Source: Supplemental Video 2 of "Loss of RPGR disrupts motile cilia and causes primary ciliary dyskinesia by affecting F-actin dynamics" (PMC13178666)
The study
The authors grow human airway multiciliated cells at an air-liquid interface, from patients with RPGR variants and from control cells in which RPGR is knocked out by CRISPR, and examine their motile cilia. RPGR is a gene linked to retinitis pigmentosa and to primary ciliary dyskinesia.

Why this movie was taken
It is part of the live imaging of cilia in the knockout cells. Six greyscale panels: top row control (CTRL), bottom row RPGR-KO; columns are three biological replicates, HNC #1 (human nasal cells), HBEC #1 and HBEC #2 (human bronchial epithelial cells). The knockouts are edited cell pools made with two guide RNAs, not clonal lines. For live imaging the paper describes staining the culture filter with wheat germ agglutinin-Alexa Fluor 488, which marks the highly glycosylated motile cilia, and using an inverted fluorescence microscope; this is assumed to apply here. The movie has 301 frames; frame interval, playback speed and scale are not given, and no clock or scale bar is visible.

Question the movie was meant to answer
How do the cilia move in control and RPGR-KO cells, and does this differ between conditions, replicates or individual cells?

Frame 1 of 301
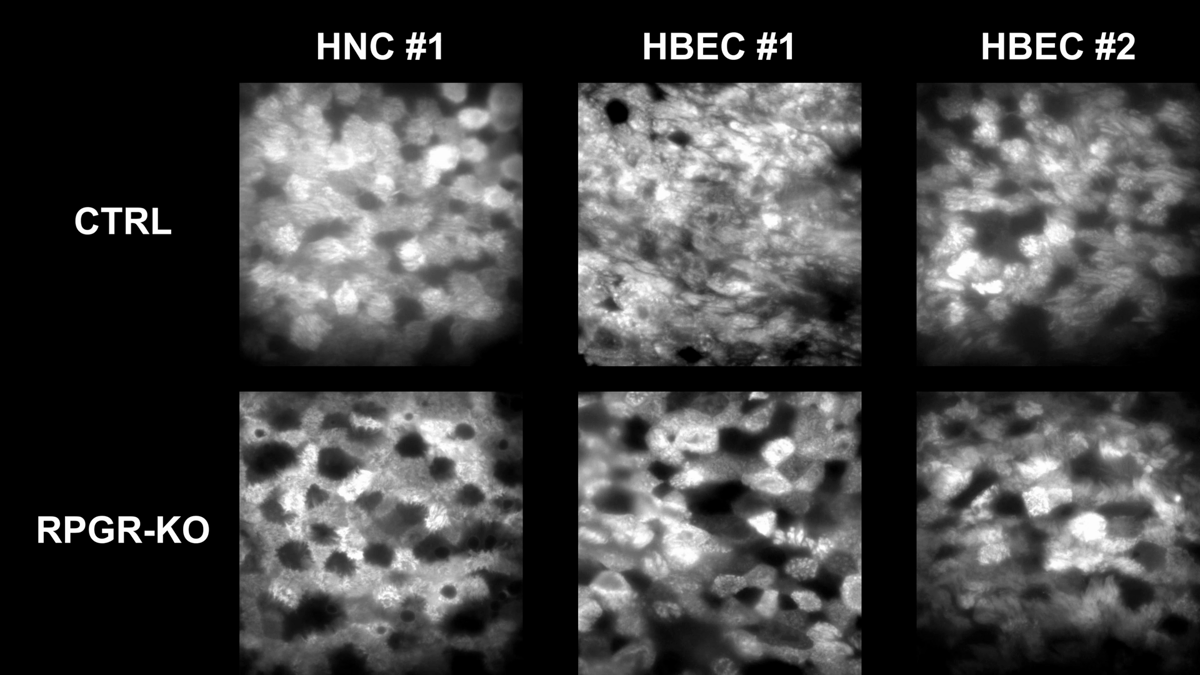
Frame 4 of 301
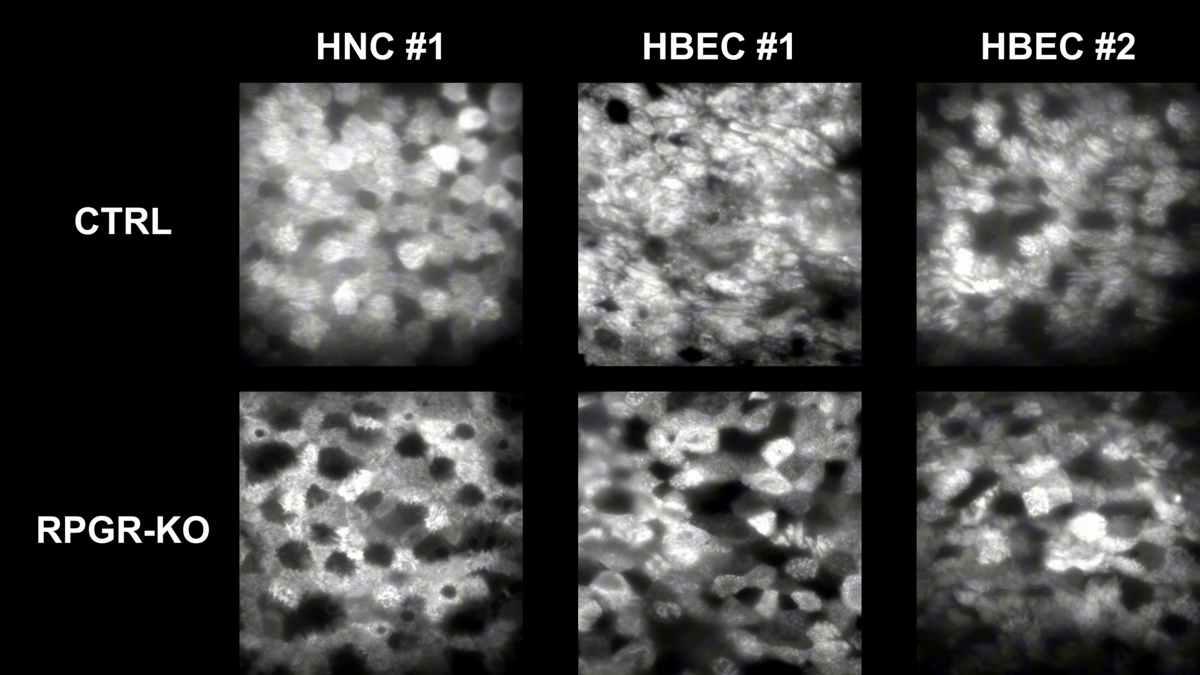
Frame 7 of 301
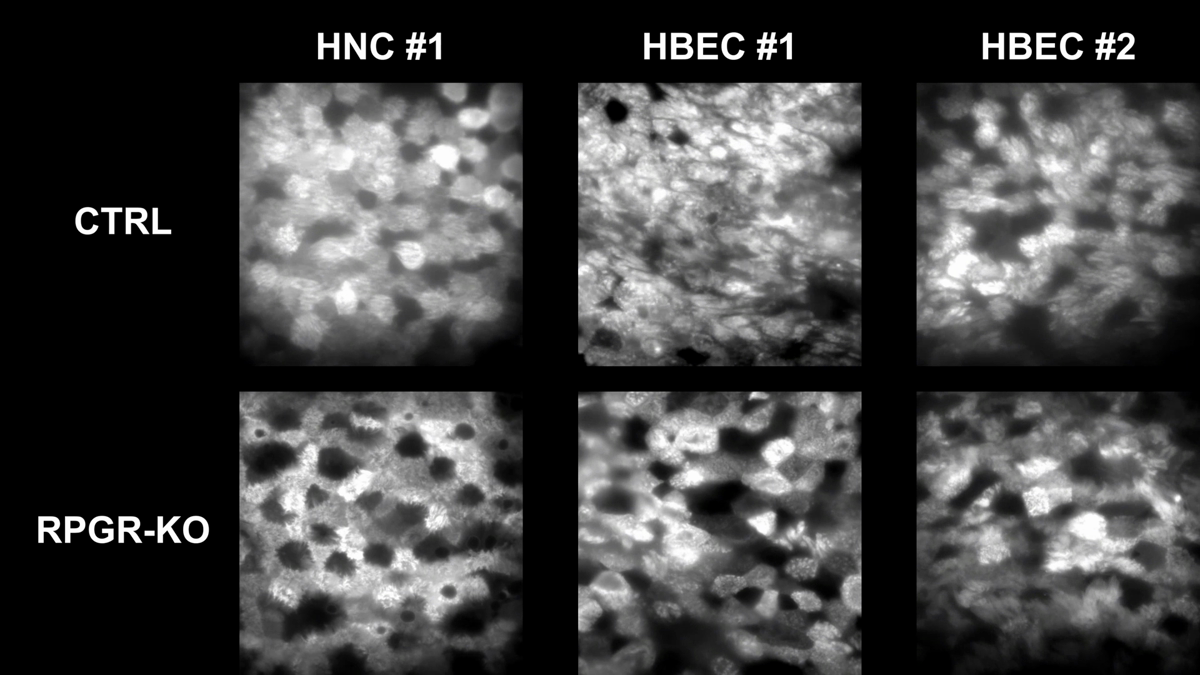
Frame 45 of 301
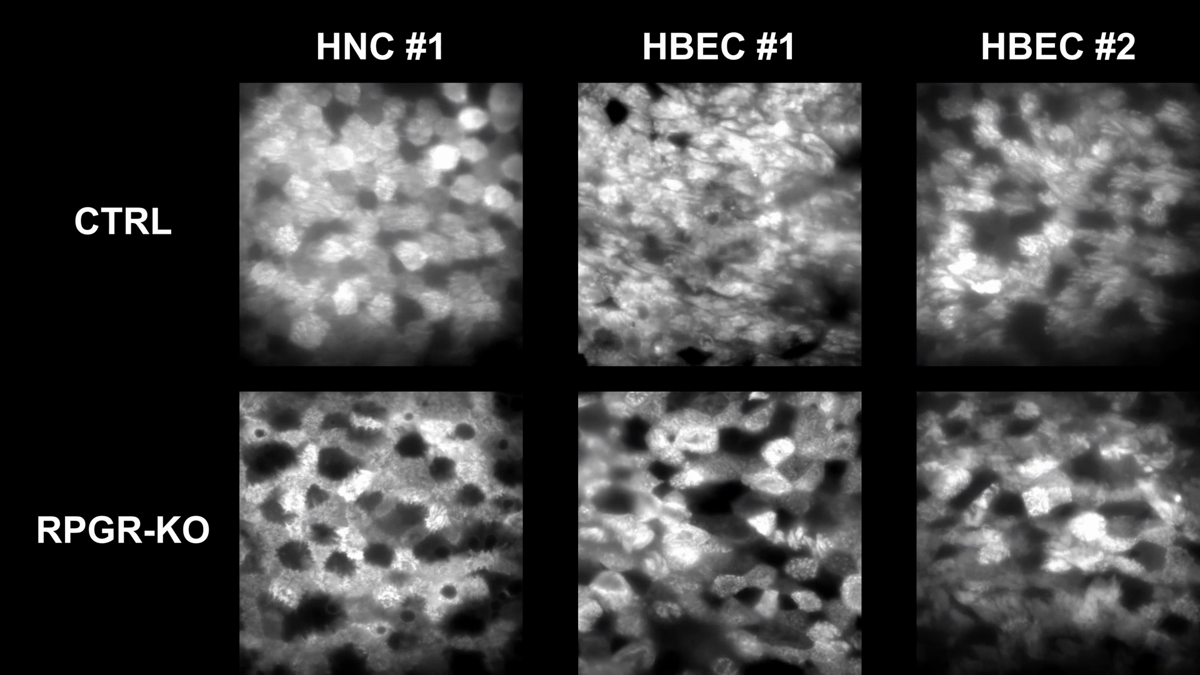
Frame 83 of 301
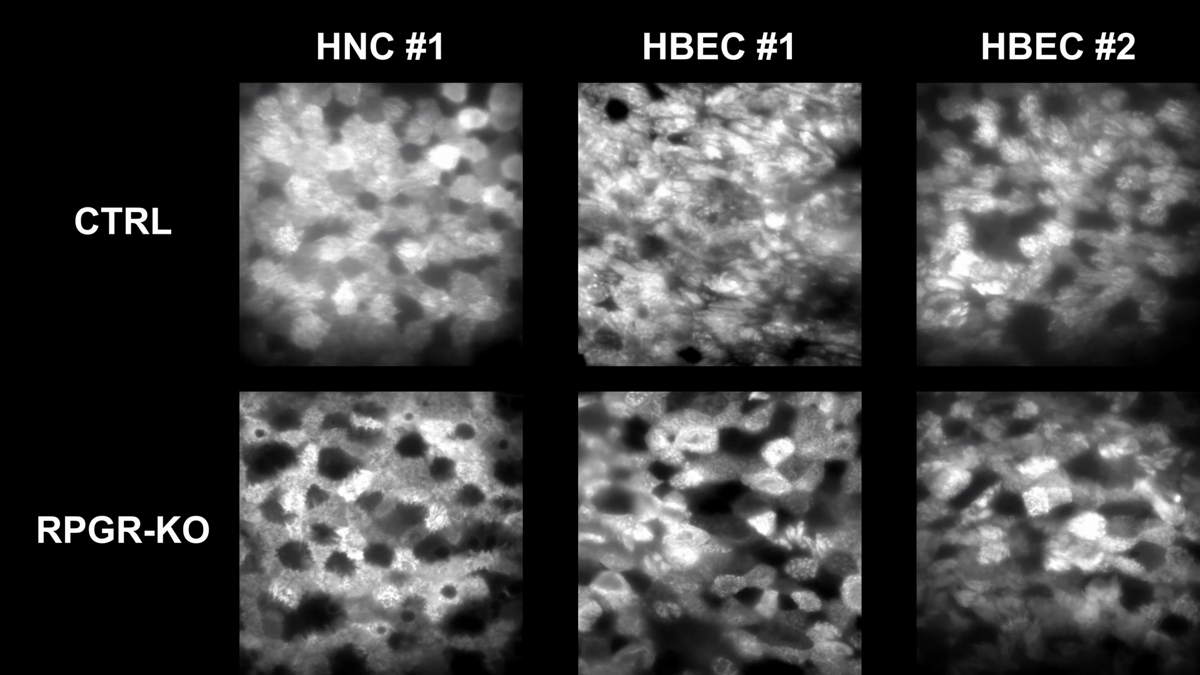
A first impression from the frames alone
A knockout tuft beats as a few separate ciliary bundles on a slow, very regular cycle. The cilia of this tuft are gathered into finger-like bundles. The bundles overlap (45, 121), separate (125, 201) and lean apart (163, 301), and the notes time the cycle at about 15 frames throughout, against about 7 in most of the matching control. Adjoining cilia take 19 to 20 frames. Moving as bundles rather than as a lawn suggests that cilia within a bundle are stuck or entangled, or that basal bodies are grouped with bare membrane between them. Either could raise the load on each bundle and slow it. RPGR loss is known from other work to disturb actin turnover, and apical actin spaces basal bodies, so a patterning defect beneath a motility defect is a plausible guess. Wheat germ agglutinin could itself crosslink sticky cilia.

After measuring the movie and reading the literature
Three slow ciliary bundles beat in sequence
In one tuft in a dish of RPGR-knockout airway cells, cilia gathered into three finger-like bundles beat slowly, at about 2 per second if the time base is right, each about a third of a cycle after its neighbour; the slowness is already published, tufted cilia also appear in a control panel, and the cause of the bundling is untested.

What cannot be tested comes first. The cause of the bundling needs basal body, actin and RPGR stains of this cell and a label-free repeat; none exists. Phase order was measured in one tuft only and not in a control tuft.

The tuft itself is real. Beside the bright triangular cell in knockout HBEC #1, cilia stand as three fingers, with gaps that stay in place for 301 frames. They repeat every 15.3 frames, scatter about 0.3 in the right bundle; the left bundle is less regular. Matching control peaks at 6.0 frames, median 7.2. Frame differences fit a 50 fps recording reduced to 30 fps. If so, the tuft beats at about 2 Hz and control at about 5 Hz, in line with Fig. 4C.

The first reader missed the order. In 3 of 3 bundles the tips follow one another by about a third of a cycle, stable to about 0.03. Flanking cilia at about 19 frames are not locked to the tuft (0.20, 0.34). The left flank is faint and stray light reaches neighbouring cells, so the right flank is the firmer case.

Bundling alone does not explain slowness. Of three bundled or clumped regions in this knockout field, one has the 15-frame period; the others take about 7 and 9 frames. A control tuft in Video 4 also beats as separable strands, and about 6% of periodic control blocks in HBEC #1 are slow, two of three checked patches recurring at that period.

The paper offers an ordinary account: knockout HBEC #1 has about 37% ciliation with unchanged basal body number, and sparse cilia in Fig. 6I, K. Missing cilia would leave groups with gaps. Two facts sit badly with it: the tips sweep about 6-7 µm, nearly full range, and the bundles are ordered although the paper reports disturbed polarity. Lectin sticking is a live rival: WGA was used at 100 µg/mL, and PMC7468155 found 15% slower beating and suspected aggregation. That could bundle cilia, but is too small for the slowness.

The tuft appears in Fig. 4B, in the slow blue part of the map, so its slowness is published. I found no description of the bundles or their sequence, though Figs. 1, 5, 7, 8 and the supplementary figures were not viewed. Metachronal order is well known (abstracts). What is left is one measured example, worth repeating in more tufts before any claim about RPGR.

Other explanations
1. Lectin or residual mucus sticks cilia, alone or on top of the defect: 0.25. For: 100 µg/mL WGA; WGA lowered mouse tracheal beat by about 15% with suspected aggregation. Against: too small for 5 to 2 Hz; controls were stained alike. The needed label-free test cannot be run.
2. Ordinary side-on tuft unrelated to RPGR: 0.2. For: a Video 4 control tuft beats as separable strands (9.45 displayed frames), and slow control patches exist. Against: KO field is far slower overall. The main control lawn is too crowded to see isolated bundles, so their absence there says nothing.
3. Basal bodies clustered by abnormal actin: 0.05. Fig. 6B basal bodies look spread, but this cell was not stained.
4. Bundling load causes the slowness (may accompany 1-3): not supported; only 1 of 3 bundled or clumped regions in the same KO field has the 15-frame period, the others 7.06 and about 8.8.
5. Bundles are only wave crests: unlikely; fixed x positions and gaps for 301 frames.

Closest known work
PMC13178666 (opened, passages and figures): same field; slow, heterogeneous beating and sparse cilia reported; bundles and their lags not found described. PMC7468155 (opened, passages): nearest opened outside paper; WGA imaging of airway cilia, neighbouring cells differ while metachronal beating persists, about 15% slower with WGA; no RPGR, no discrete bundles in the passages read. PMC9940908, PMC4528573 (abstract only): local or metachronal synchronisation in zebrafish and Volvox. PMC7616087 (abstract only): Xenopus multiciliated cells as ciliary bundles. PMC7382491 (abstract only): bundled ependymal cilia, Rsph9 mutant. Left as new: measured phase order in one slow three-bundle tuft.

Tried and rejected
First period-map script printed nothing; rerun with a stricter test. In Video 4 the KO and LatA panels gave one period across the whole panel, probably flicker or stray light, so only local boxes were used. Video 4 repeats every third frame (100 near-duplicates), so its periods were not turned into Hz. HNC #1 control (pooled 18.8 frames) not trusted: blurred, weakly periodic, possibly aliased. Phase order was not measured in control tufts or in the other clumped KO cells.

